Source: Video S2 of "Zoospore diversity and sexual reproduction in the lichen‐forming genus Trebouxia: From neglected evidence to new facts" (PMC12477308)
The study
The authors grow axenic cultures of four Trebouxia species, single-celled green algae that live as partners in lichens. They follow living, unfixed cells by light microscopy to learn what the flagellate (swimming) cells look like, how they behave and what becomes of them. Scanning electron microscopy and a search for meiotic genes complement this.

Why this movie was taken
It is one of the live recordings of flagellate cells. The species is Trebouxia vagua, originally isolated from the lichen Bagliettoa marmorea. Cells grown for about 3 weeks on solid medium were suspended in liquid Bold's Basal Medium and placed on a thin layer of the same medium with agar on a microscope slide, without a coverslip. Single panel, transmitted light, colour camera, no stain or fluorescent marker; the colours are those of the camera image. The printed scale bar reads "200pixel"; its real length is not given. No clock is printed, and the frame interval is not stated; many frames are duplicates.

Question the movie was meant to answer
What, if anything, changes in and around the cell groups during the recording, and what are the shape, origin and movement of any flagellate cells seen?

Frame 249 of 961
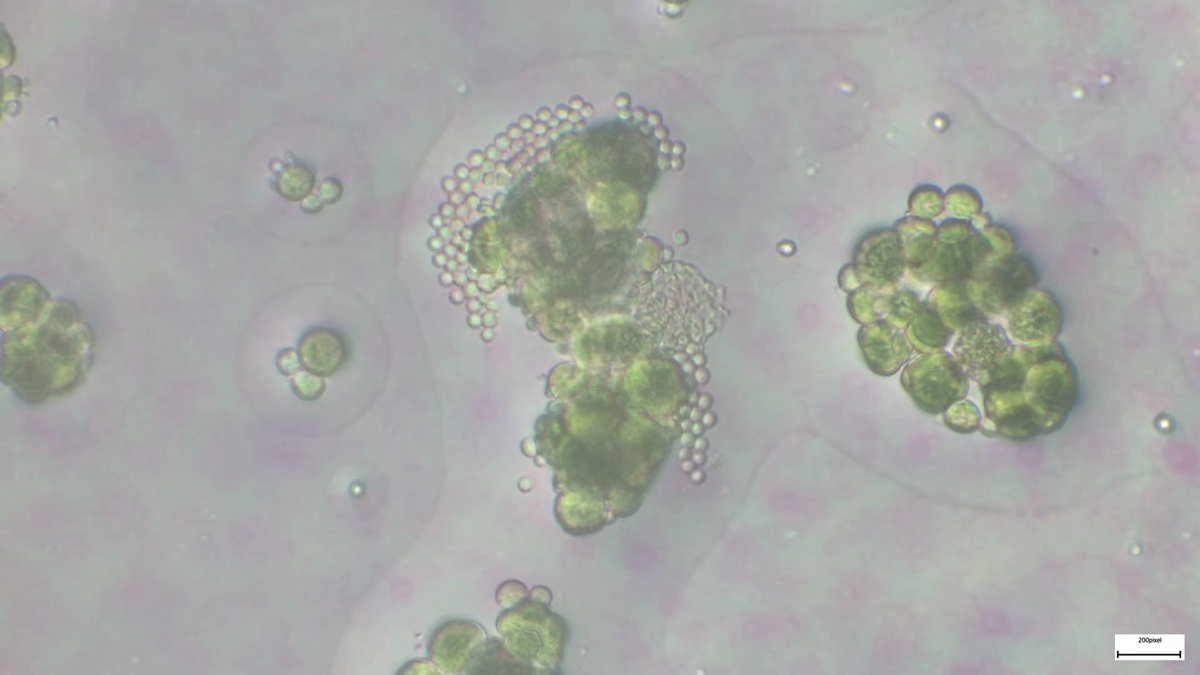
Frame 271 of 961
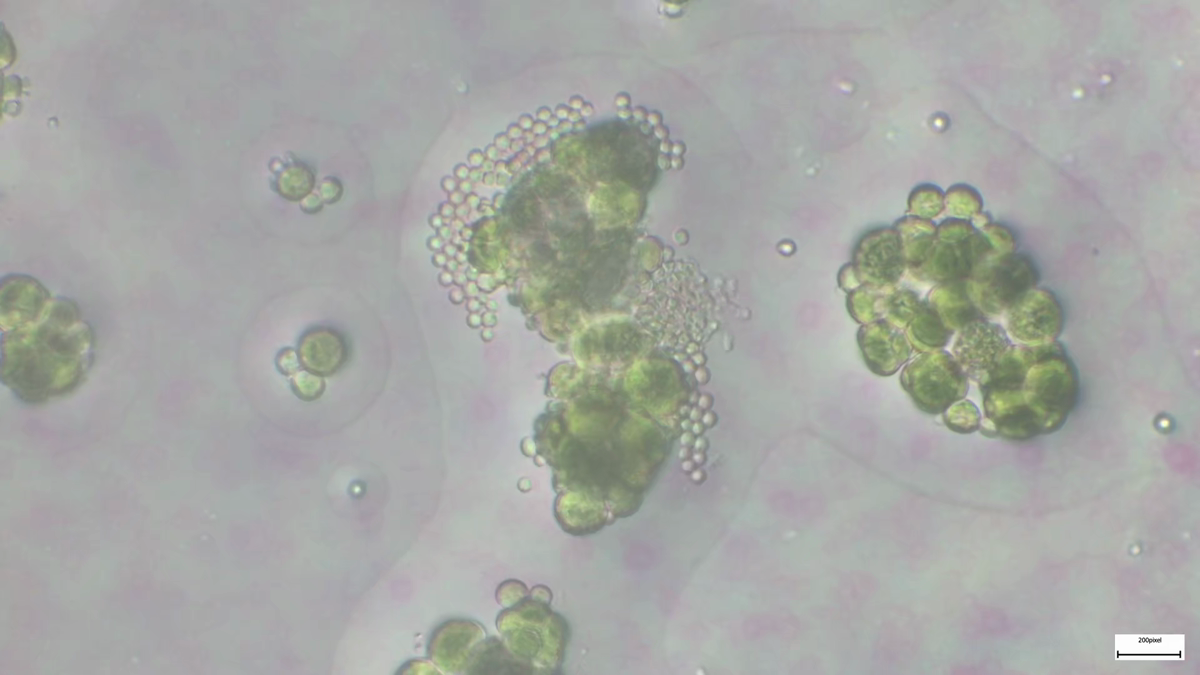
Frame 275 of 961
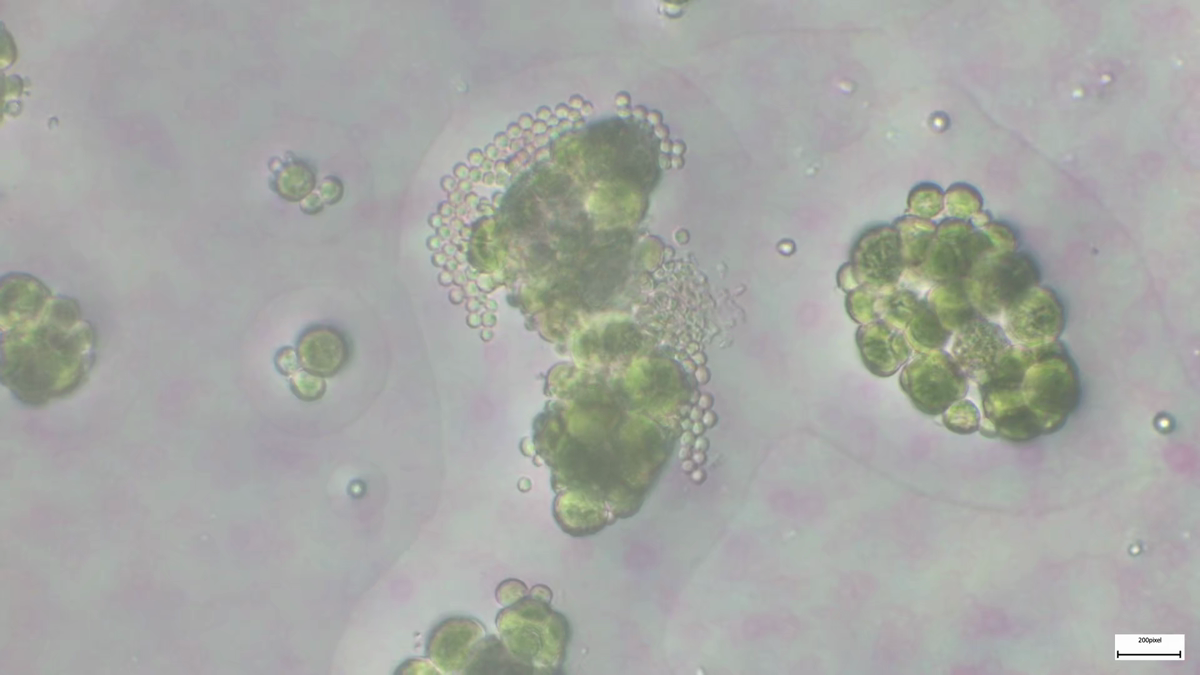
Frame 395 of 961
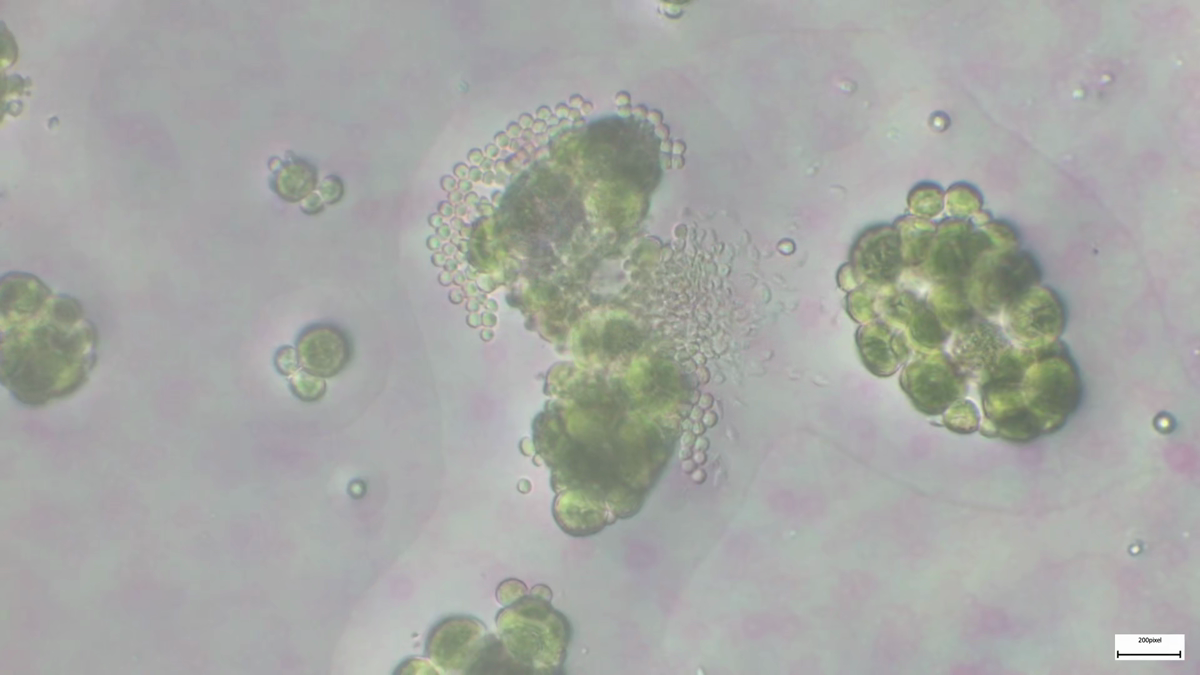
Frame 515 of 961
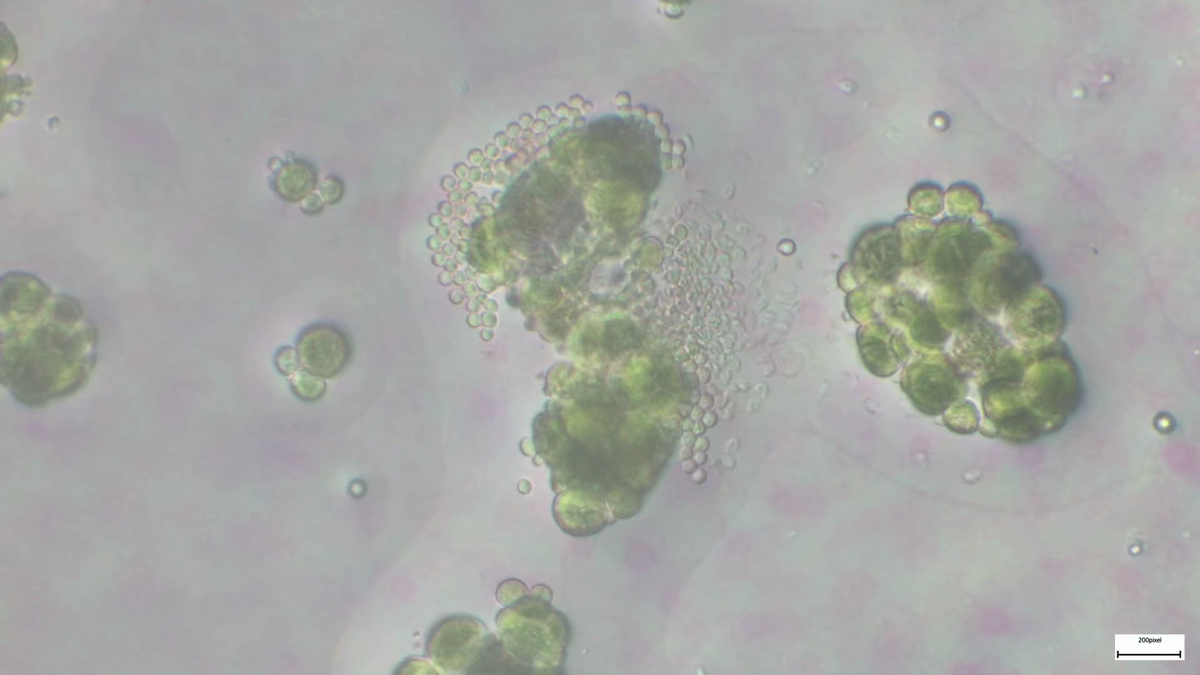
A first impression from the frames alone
A smooth, round, clear vesicle appears before the surge and is replaced by a smaller, angular space during it. Seen: a curved outline at 302 becomes a round, clear-centred disc by 330-357. By 385-395 a smaller, irregular clear space lies there, and the crowd surges over the same interval (371-387). My notes treated the outline as an emptied wall, but it precedes the surge and loses its roundness with it. Inference: it may be a pressurised hyaline vesicle or swelling matrix that pushes the second brood out and then collapses, so discharge would be driven by pressure and not only by swimming. Alternatively, the original clear gap at almost the same place reopened once the swollen mass deflated.

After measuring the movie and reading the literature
Pale disc is clearing tissue, not a vesicle
A round pale disc seen in a group of algal cells just before a burst of swimming spores does not behave like an inflated bubble that collapses; it is best read as a gap or emptied cell wall that becomes visible as the spore mass covering it thins and leaves.

First, what could not be tested. There is one event, without depth, wall or mucilage stain, or osmotic change, so neither the nature of the disc nor the driving force of discharge can be settled. The one same-species movie, S4, does not show a usable release. Neighbour recoil, the only mechanical sign, failed to repeat in 2 of 2 testable movies.

Trebouxia zoospores usually leave their mother cell through a crack, packed in a gelatinous sheath, then scatter. The first reader saw a round clear disc just before a crowd surged out, and proposed a pressurised vesicle that pushes and collapses.

The disc is real: faint by 303, plain by 335-365, before the surge at 371-387, in a stretch without splice or light change. Its collapse is not confirmed. Over 24 trace settings, 70% (62-76%) of its area loss is complete by 369; 30% falls in the surge. Circularity stays at 0.93-0.95. It is darkest when largest and reaches background brightness as the zoospores leave, clearing fastest during the surge. A clear vesicle would be expected to do the reverse, unless covered by green material.

Earlier, a dark mass moves over a bright gap at this place. The favoured reading is that this mass thins and leaves, letting the old gap or an emptied wall show through. The authors mark their releasing zoosporangium here. In S1 and S3 (2 of 2) the emptied wall pales before the brood disperses, so appearing before the surge does not argue against an emptied wall. Against this reading: the rim is regular, no round shell clearly persists, the later opening only partly overlaps the gap, and the authors imply one releasing zoosporangium, so the late crowd may belong to the same brood. A clear core within a hollow mass remains possible.

In this movie 2 of 6 neighbours move out by 1-1.5 px before the surge and return by 2-3 px, one with weak matches, while lobe flow changes from slight expansion to convergence. That is seen; pressure as its cause is inferred. In S3 neighbours move toward the emptying shell without a push and return; in S1 shifts are near the control error.

The nearest opened paper is the source itself. What it leaves unsaid is only the disc's timing and a weak recoil. The vesicle interpretation is not supported.

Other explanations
1) Pressurised hyaline vesicle or swelling matrix that pushes the brood out and collapses (about 10%). For: precedes the surge; 2 of 6 neighbours move out and return; lobe flow converges during the surge; 30% of the area loss falls in the surge. Against: 70% of the loss comes earlier, no measured loss of roundness, clears instead of vanishing; no such body in 2 of 2 testable movies. A vesicle under a green layer is not excluded.
2) Clear core of a hollow zoospore mass or sporangium, bounded by its sheath (about 20%). For: dark concentric rim and smooth outline at 303-371; does not need a second brood. Against: green clumps remain around the opening after the surge; no sheath resolved.
3) Focus, compression or splice (about 5%). Against: 281-411 is continuous, controls still, background flat. The focus step at 271-279 does affect when the outline first shows.
4) Swimming alone drives the exit: not tested against pressure. Active exit could also let a packed lobe relax.

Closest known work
Nearest: PMC12477308 (opened; source): sheathed brood leaving through a cracked wall, releasing sporangium marked at this spot. Left as new: only the measured timing of the disc and a weak recoil of 2 of 6 neighbours.
PMC12835649 (opened, keyword passages): same authors' protocol; mentions release, no mechanics in the passages read.
PMC12691653 (opened, keyword passages): in the bacterium Actinoplanes missouriensis the envelope turns transparent and the sporangium swells with water before spores leave; similar order, unrelated organism.
Skaloud 2015 (Asterochloris, gelatinous sheath) is known only through the source's citation, not opened. No open paper on swelling-driven zoospore discharge in Trebouxia was found; older phycology is poorly covered.

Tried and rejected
Grey-level segmentation leaked into the background from 371 on; replaced by a polar edge trace, checked over 24 settings. First-edge radius mixes outer rim and inner window; not used. Frames before 281 were left out of neighbour tracking. The small-cell track was dropped after 441. Recoil in S1: 0 of 3 neighbours clearly recoil; shifts of 0.4-0.9 px after dispersal against control disagreement of 0.5 px; an earlier whole-pixel test was also blank. Recoil in S3: two grey neighbours move toward the emptying shell before dispersal and continue afterwards, with no outward push and return; two others stay within 0.2 px from 164 on. S4 was dominated by free swimmers and recompression peaks. An earlier draft gave 74% of area loss before the surge from one trace setting; the 24-setting median is 70%.

